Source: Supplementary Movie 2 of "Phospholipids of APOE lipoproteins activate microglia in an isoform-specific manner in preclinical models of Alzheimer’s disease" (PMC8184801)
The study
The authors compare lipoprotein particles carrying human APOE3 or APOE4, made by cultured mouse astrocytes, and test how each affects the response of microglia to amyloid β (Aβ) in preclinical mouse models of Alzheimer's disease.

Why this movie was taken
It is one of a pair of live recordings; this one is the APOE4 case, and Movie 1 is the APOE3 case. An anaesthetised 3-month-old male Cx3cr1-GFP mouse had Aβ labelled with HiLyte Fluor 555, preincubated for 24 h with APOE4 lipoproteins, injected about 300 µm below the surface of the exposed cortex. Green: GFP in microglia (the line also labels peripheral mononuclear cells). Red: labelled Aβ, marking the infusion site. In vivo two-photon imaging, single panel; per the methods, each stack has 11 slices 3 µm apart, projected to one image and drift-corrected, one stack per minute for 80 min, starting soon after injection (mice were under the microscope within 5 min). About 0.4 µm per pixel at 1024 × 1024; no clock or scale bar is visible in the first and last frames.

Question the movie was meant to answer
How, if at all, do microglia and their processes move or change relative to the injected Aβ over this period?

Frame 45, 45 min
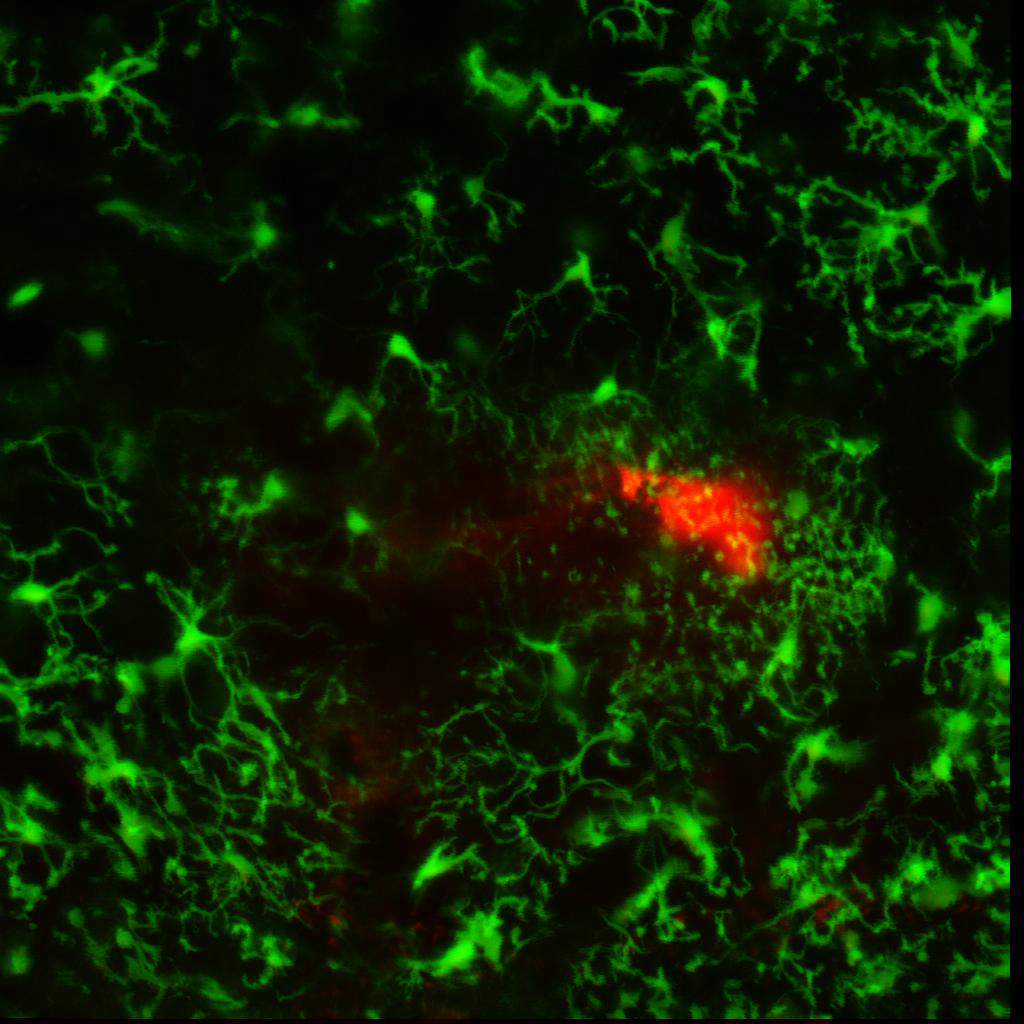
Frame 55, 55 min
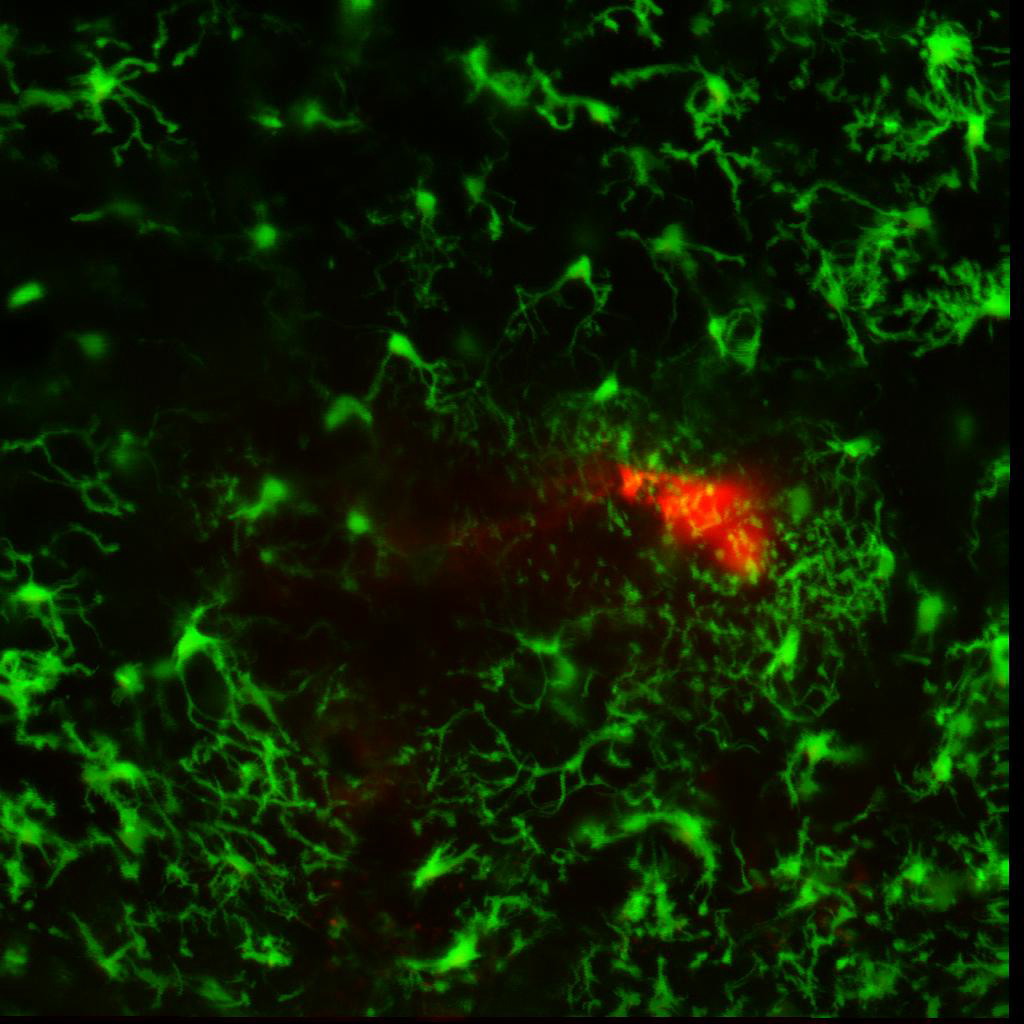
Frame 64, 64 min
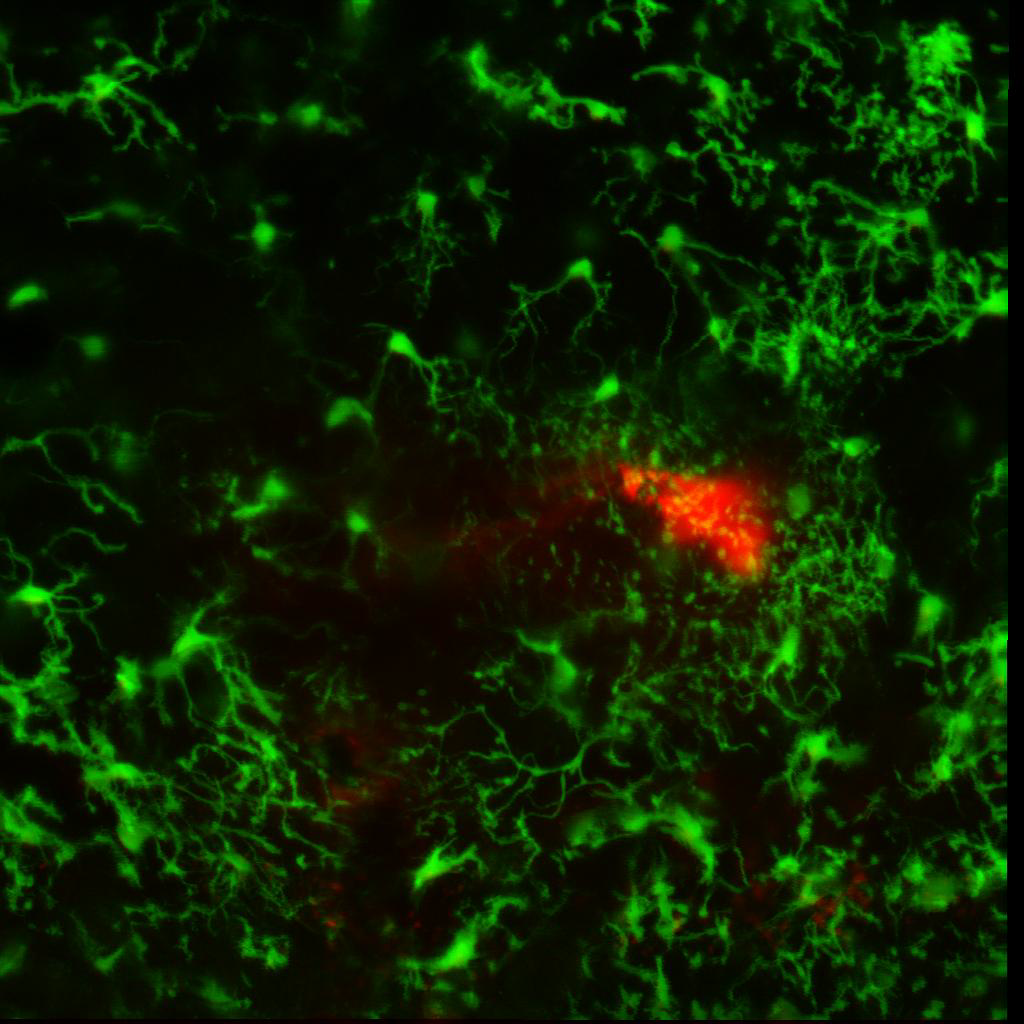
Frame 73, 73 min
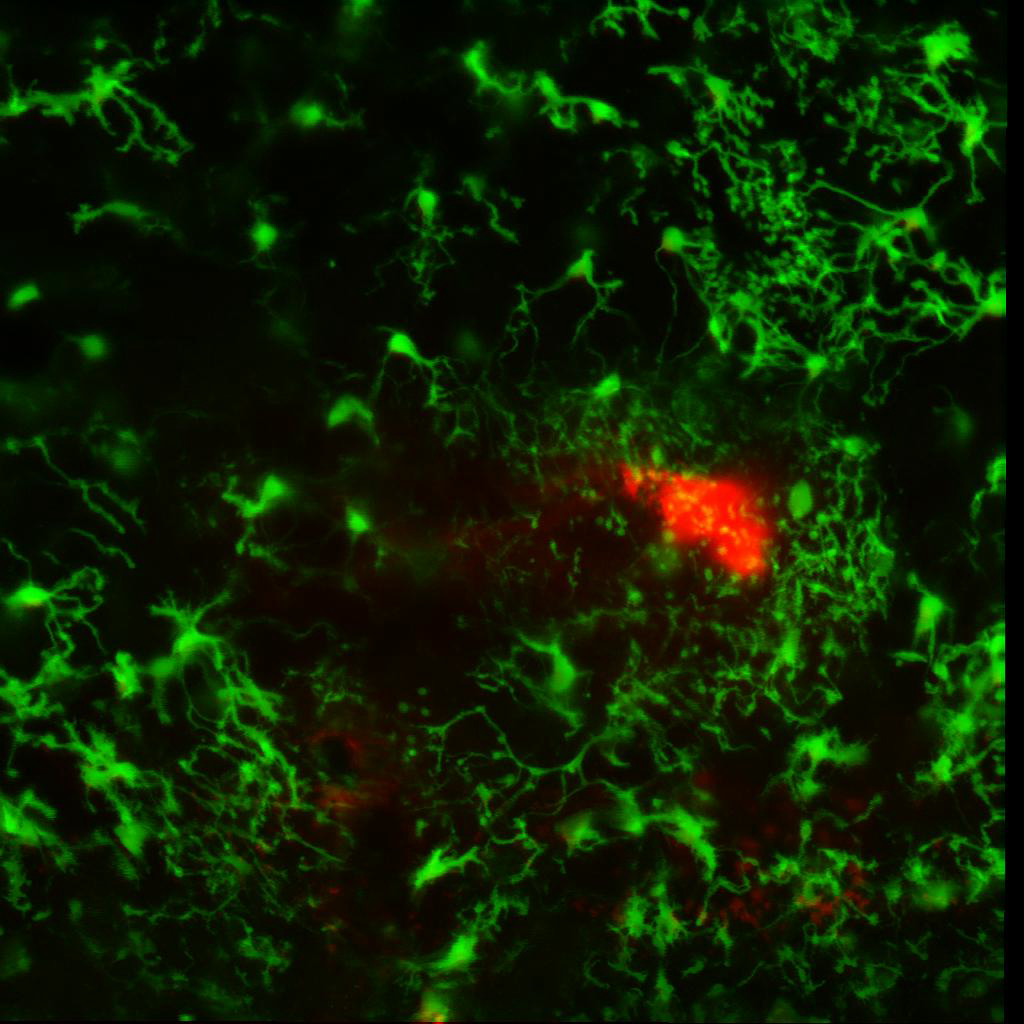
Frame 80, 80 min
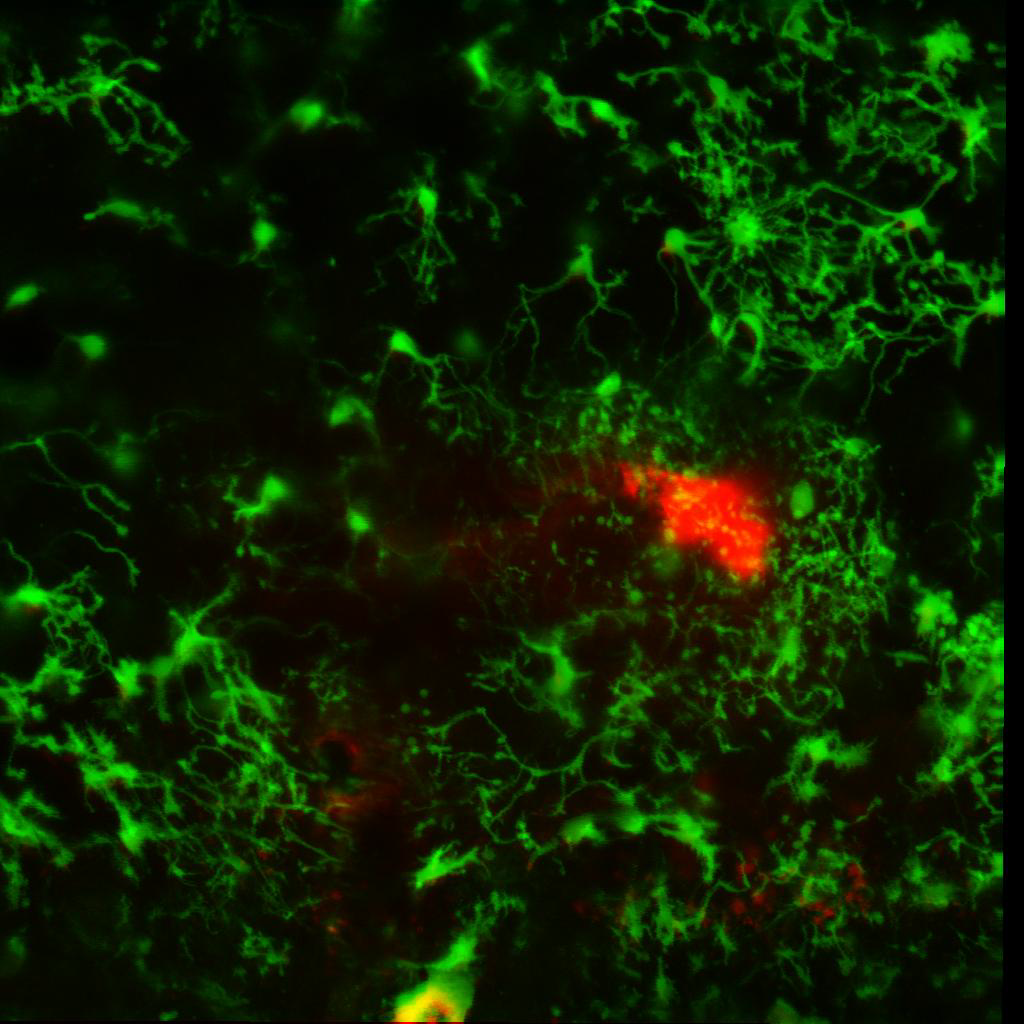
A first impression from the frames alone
A convergence focus changes place within one patch of cortex and recruits more cells as it goes. Seen: processes knot beside one large cell at about 50-53 min and form a ring between two neighbours by 57-61. They meet the basket cell's fan at 63-66, pack into a brush around a node by 67-68, then leave it and build a rosette in the gap above by 77-80. Somata stay in place. Each focus lies next to the previous one and draws in more arbors, while microglia elsewhere in the field show nothing on this scale. Known: focal ATP/ADP draws processes through P2Y12. Inference: the source may move or relay, for example along a stressed vessel or neurite, through astrocytic ATP release, or by released ATP triggering the next site. A single fixed laser burn or wound source does not easily explain the redirection after 69 min, and whole-field phototoxicity does not easily explain the single patch.

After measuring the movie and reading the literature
Microglia arms gather at one spot after another
In one patch of a living mouse brain, away from the injected amyloid, the arms of several stationary microglia gathered into tight knots at five separate spots over about 35 minutes; the companion movie has similar gatherings, and nothing shows that one knot causes the next.

First, what failed. The claim that a gathering point changes place needs order in space and time, depth, and a measure of the attracting signal. The order test finds nothing: the route through the five sites is 279 µm against 299 µm for shuffled times (p=0.32), and closeness in time does not go with closeness in space (p=0.25). Five points give little power. Depth and signal cannot be tested in this projected, two-colour movie.

What is seen is clear. Microglia arms, with cell bodies in place, gather into knots at five sites in the upper-right patch between about 45 and 80 min. Five of the seven strong sites in the field lie there; the other two are at the edges. Green at three dark sites rises from 10-13 to 128-166 while controls stay flat. At three of the five, a ring of tips closes to a point, at 2.4-2.6 µm/min in the two best cases; the other two give no clean ring. Drift, focus and saturation do not explain this.

These are separate gatherings rather than a moving one. The first stays bright to the end, two others leave remnants, and the sites zigzag by 103, 42, 61 and 57 µm. The crowding into one patch is weak evidence: p=0.03 at one radius and 0.05-0.14 at three others.

The APOE3 movie has three comparable sites but no clustered series. Convergence therefore is not peculiar to this APOE4 recording; rates cannot be compared from one movie each.

The simplest account is repeated microglial process convergence, already described in living cortex (PMC5237828), at speeds like those toward laser damage (PMC6513965). ATP release, light damage and injection injury are untested causes. The scan was nearly continuous, but I found no laser power and there is no uninjected control. I put a relay at 7%.

The paper already prints the sequence. Supplementary Fig. 5f shows the top-right knot, brush and rosette at 50-80 min, uncommented. Fig. 3d shows the rosette, and one of its APOE3 insets lies on a convergence in Movie 1, offered as an example of migration and directionality. The text passages I read discuss only approach to amyloid. What remains is a caution: in these two movies, some process movement is toward spots other than the deposit. Unprojected stacks, an ATP sensor with P2Y12 block, and uninjected cortex at lower power would decide the cause.

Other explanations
1. Relay, each site triggering the next (about 7%). Needs: order in time and space beyond chance (run, not found, low power), depth (no stacks), a signal sensor (not available). For: by eye, C rises as B fades, E's ring starts as C peaks, F's tips gather just after E completes. Against: first step 103 µm; (644,24) fires at the same time as B; no series in Movie 1.
2. One moving source (about 2%). Against: foci persist, zigzag, no labelled object moving between them.
3. Light damage at hot spots (a form of the best explanation, perhaps a third of it). For: almost continuous scanning (4.4 µs dwell x 1024 x 1024 x 11 slices, about 51 of every 60 s, computed). Against: no debris or autofluorescent sphere seen; one APOE3 site by f19. No laser power was returned by my search for mW, so untested.
4. Delayed damage from pipette, craniotomy or fluid (another form). Against: sites are not ordered by distance from the deposit. Needs uninjected cortex; untested.
5. APOE4-specific effect (<5%). Against: APOE3 movie has 3 sites. One movie each cannot compare rates.
6. Artefact of drift, focus or projection (<3% for convergence; the depth relation between foci is unknown). Against: checks.

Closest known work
Nearest: PMC5237828 (opened as passages), microglial process convergence in slices and in vivo in Cx3cr1-GFP mice: processes "spontaneously converge at distinct sites and make transient focal aggregations"; increased by seizures, glutamate, IL-1β; P2Y12-dependent; low in naive cortex. Same: form, reporter line, one stack per minute. Left as new: 5 sites in one patch after Aβ-lipoprotein injection.
PMC6513965 (opened as passages): photodamage-directed motility in vivo, 1.2-2.6 µm/min. Same: radial closing and speed. Differs: deliberate ablation.
PMC10830686 (review, opened as passages): localized ATP events of about 10 µm in cortex after LPS; a candidate trigger, not measured here.
PMC4424843 (opened as passages): microglial calcium after laser injury; induced lesion.
PMC10929239 (opened as passages): APOE4 slows process movement toward ATP and Aβ in slices; not off-target foci.
PMC7398694 (abstract only): in vivo ATP sensor.
From memory, untested: Eyo 2015 itself; flashing astrocytic ATP after injury (not retrieved).

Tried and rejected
Against my reading or unclear: patch clustering p=0.03 at one radius, 0.05-0.14 at three others, on a patch noticed before testing. An earlier version with A counted twice gave p=0.003-0.012 at 10-12 SD but 0.47 at 8 SD; I do not use it. Order tests found nothing, with low power. A and B lack a clean closing front. Small red residual at A unresolved. Automated onset times unreliable for A, B and O1.
Rejected: drift or focus; red tracer at B, E, F; one travelling focus; APOE4-only; basket as a knot of its own.

